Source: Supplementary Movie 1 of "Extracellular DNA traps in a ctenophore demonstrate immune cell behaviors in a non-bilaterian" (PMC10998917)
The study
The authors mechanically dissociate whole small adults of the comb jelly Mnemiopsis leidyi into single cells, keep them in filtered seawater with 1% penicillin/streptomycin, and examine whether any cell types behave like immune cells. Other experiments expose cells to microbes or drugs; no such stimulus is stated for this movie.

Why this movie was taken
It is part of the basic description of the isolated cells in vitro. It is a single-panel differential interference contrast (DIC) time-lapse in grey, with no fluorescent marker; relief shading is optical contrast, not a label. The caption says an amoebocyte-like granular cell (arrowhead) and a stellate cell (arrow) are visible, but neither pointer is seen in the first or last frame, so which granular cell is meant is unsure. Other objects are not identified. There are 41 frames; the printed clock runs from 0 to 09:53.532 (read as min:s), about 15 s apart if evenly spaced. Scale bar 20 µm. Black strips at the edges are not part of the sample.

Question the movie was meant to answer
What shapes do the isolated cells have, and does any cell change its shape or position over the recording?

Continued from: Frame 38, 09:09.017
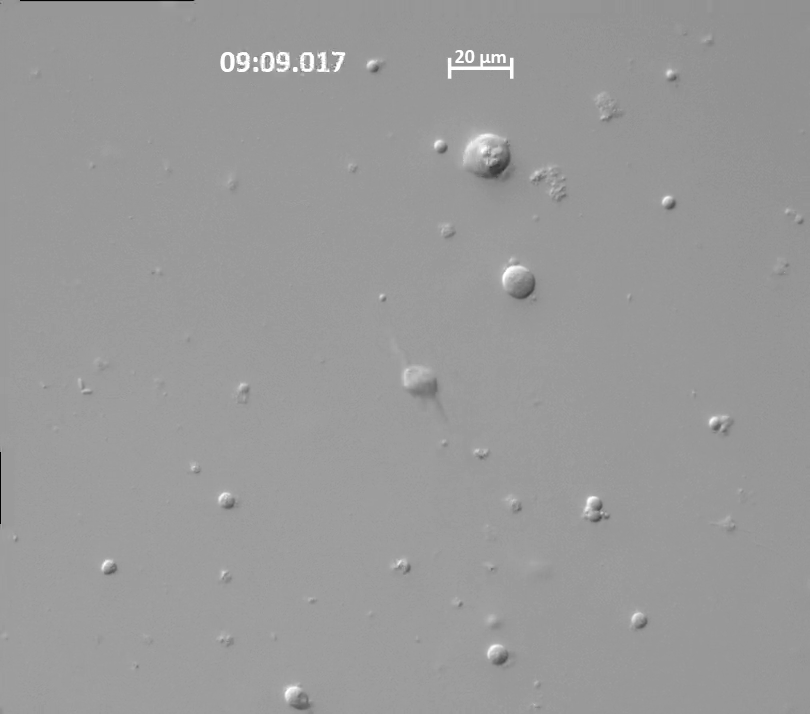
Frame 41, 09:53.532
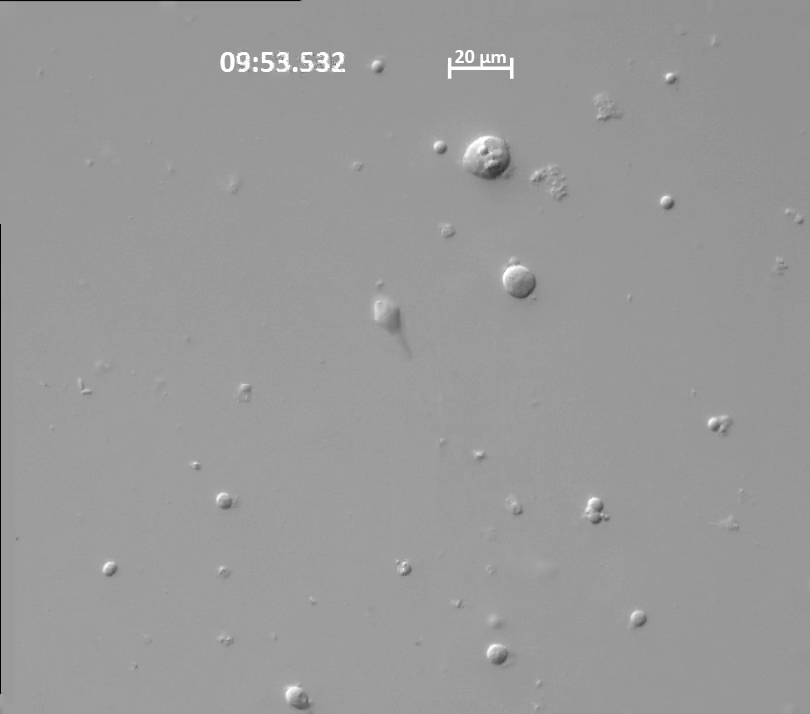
The stellate cell ends the movie crawling smoothly, holding one direction instead of reversing. Its body advances about 11, 9 and then 3-4 µm in successive 15 s steps, slowing into a teardrop with one tail. At first the front tip gains only about 4 µm while the body closes on it; the front process then extends about 13 µm, past a small particle, before fading from view. The tail tip follows at almost the body's pace, staying about 10 µm behind the body's rear edge. Unlike the earlier fixed tethers, this tail is dragged along, so rear adhesions probably release as fast as the front advances, avoiding stored tension and recoil. A faint strand remains on the substrate where an earlier process and the body had been, probably membrane the cell left stuck there. The cell passes the round cell without approaching it.

The particle ahead shifts about 4 µm along the cell's path, so the front probably pushes it; engulfment is not shown.

The granular cell's lobe draws out a small point that later retracts, while its inclusions rearrange, again without travel. The smooth round cell never spread. Both remodelling cells therefore act without a stated stimulus, but only the stellate one migrates.

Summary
Freed from the mesoglea and their neighbours, these cells keep whatever shape their cytoskeleton and substrate grip can sustain. The stellate cell shows this most strongly. It alternates between spreading arms in several directions, when opposing pulls nearly cancel, and polarising, when one side wins and the body moves. It moves about 28 µm by 02:13, spreads radially by 02:43, steps in a new direction around 04:12 and pauses as a thin star at 04:56. It then builds a long arm that becomes its tail by 06:40, recoils by 07:10, flattens by 08:24 and finally crawls smoothly as a teardrop by 09:53. Its net displacement is about 70 µm, along a path roughly twice as long. Actin assembly probably extends the arms, while myosin and adhesion release move the body. The granular cell repeatedly folds and extends its margin in place. The smooth round cell never spreads; a small bead on its rim becomes distinct and shifts along the edge, and the cell's own shift of a few micrometres is no larger than that of nearby objects.

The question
The movie answers clearly for these individual cells, but only partly for cell types. At least three forms are present: stellate, coarse-granular with a mobile margin, and smooth round. The stellate cell changes both shape and position: compare its star at 00.00, flat sheet at 04:56, bipolar spindle at 07:10 and teardrop at 09:53. The granular cell changes its outline (ragged at 00.00, a veil at 02:13, a lobe at 04:56, rounded at 07:10) without clear travel. One cell of each kind cannot represent its type, the marked granular cell is not certain, and the smaller spheres remain unidentified. A second stellate cell in another movie of the study also goes from bipolar through many-armed to a compact crawling body, so this shape range is not unique to one cell. Immune function is not tested, and no engulfment is shown.

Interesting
First, the longest arm does not predict direction here. The arm that stretched to over 20 µm at 03:12 was withdrawn by 03:57 without pulling the body, and the arm built by 05:41 becomes the tail by 06:40, before the body recoils toward it by 07:10. In the study's second stellate cell, a long arm does become the front, so the relation is not fixed. Arms may be exchangeable anchors, with relative grip choosing the front. The switch is certain, the mechanism a guess. Traction-force imaging with live actin and myosin labels, or myosin inhibition, would test it.

Second, the final crawl is smoother than the earlier jerky steps, with a dragged tail instead of a fixed one. The cell may have entered a low-adhesion, persistent state, though this run lasts under a minute. Faint strands left where the old tail tip and an old process had been suggest that earlier anchors held well enough to keep some membrane. Longer tracking of many cells on substrates of different stickiness would show whether this state recurs.

Third, the stellate cell lies over or against clumps, tows a clump and a small particle several micrometres around 06:25-06:40, then leaves both outside. The second stellate cell also moves off and leaves a clump it had lain against. Such cells may stick to debris without recognising it as prey, or may only be crossing it. I am fairly confident of release, but not that every hidden particle was released. Three-dimensional imaging with labelled beads and bacteria could separate contact, adhesion and uptake.

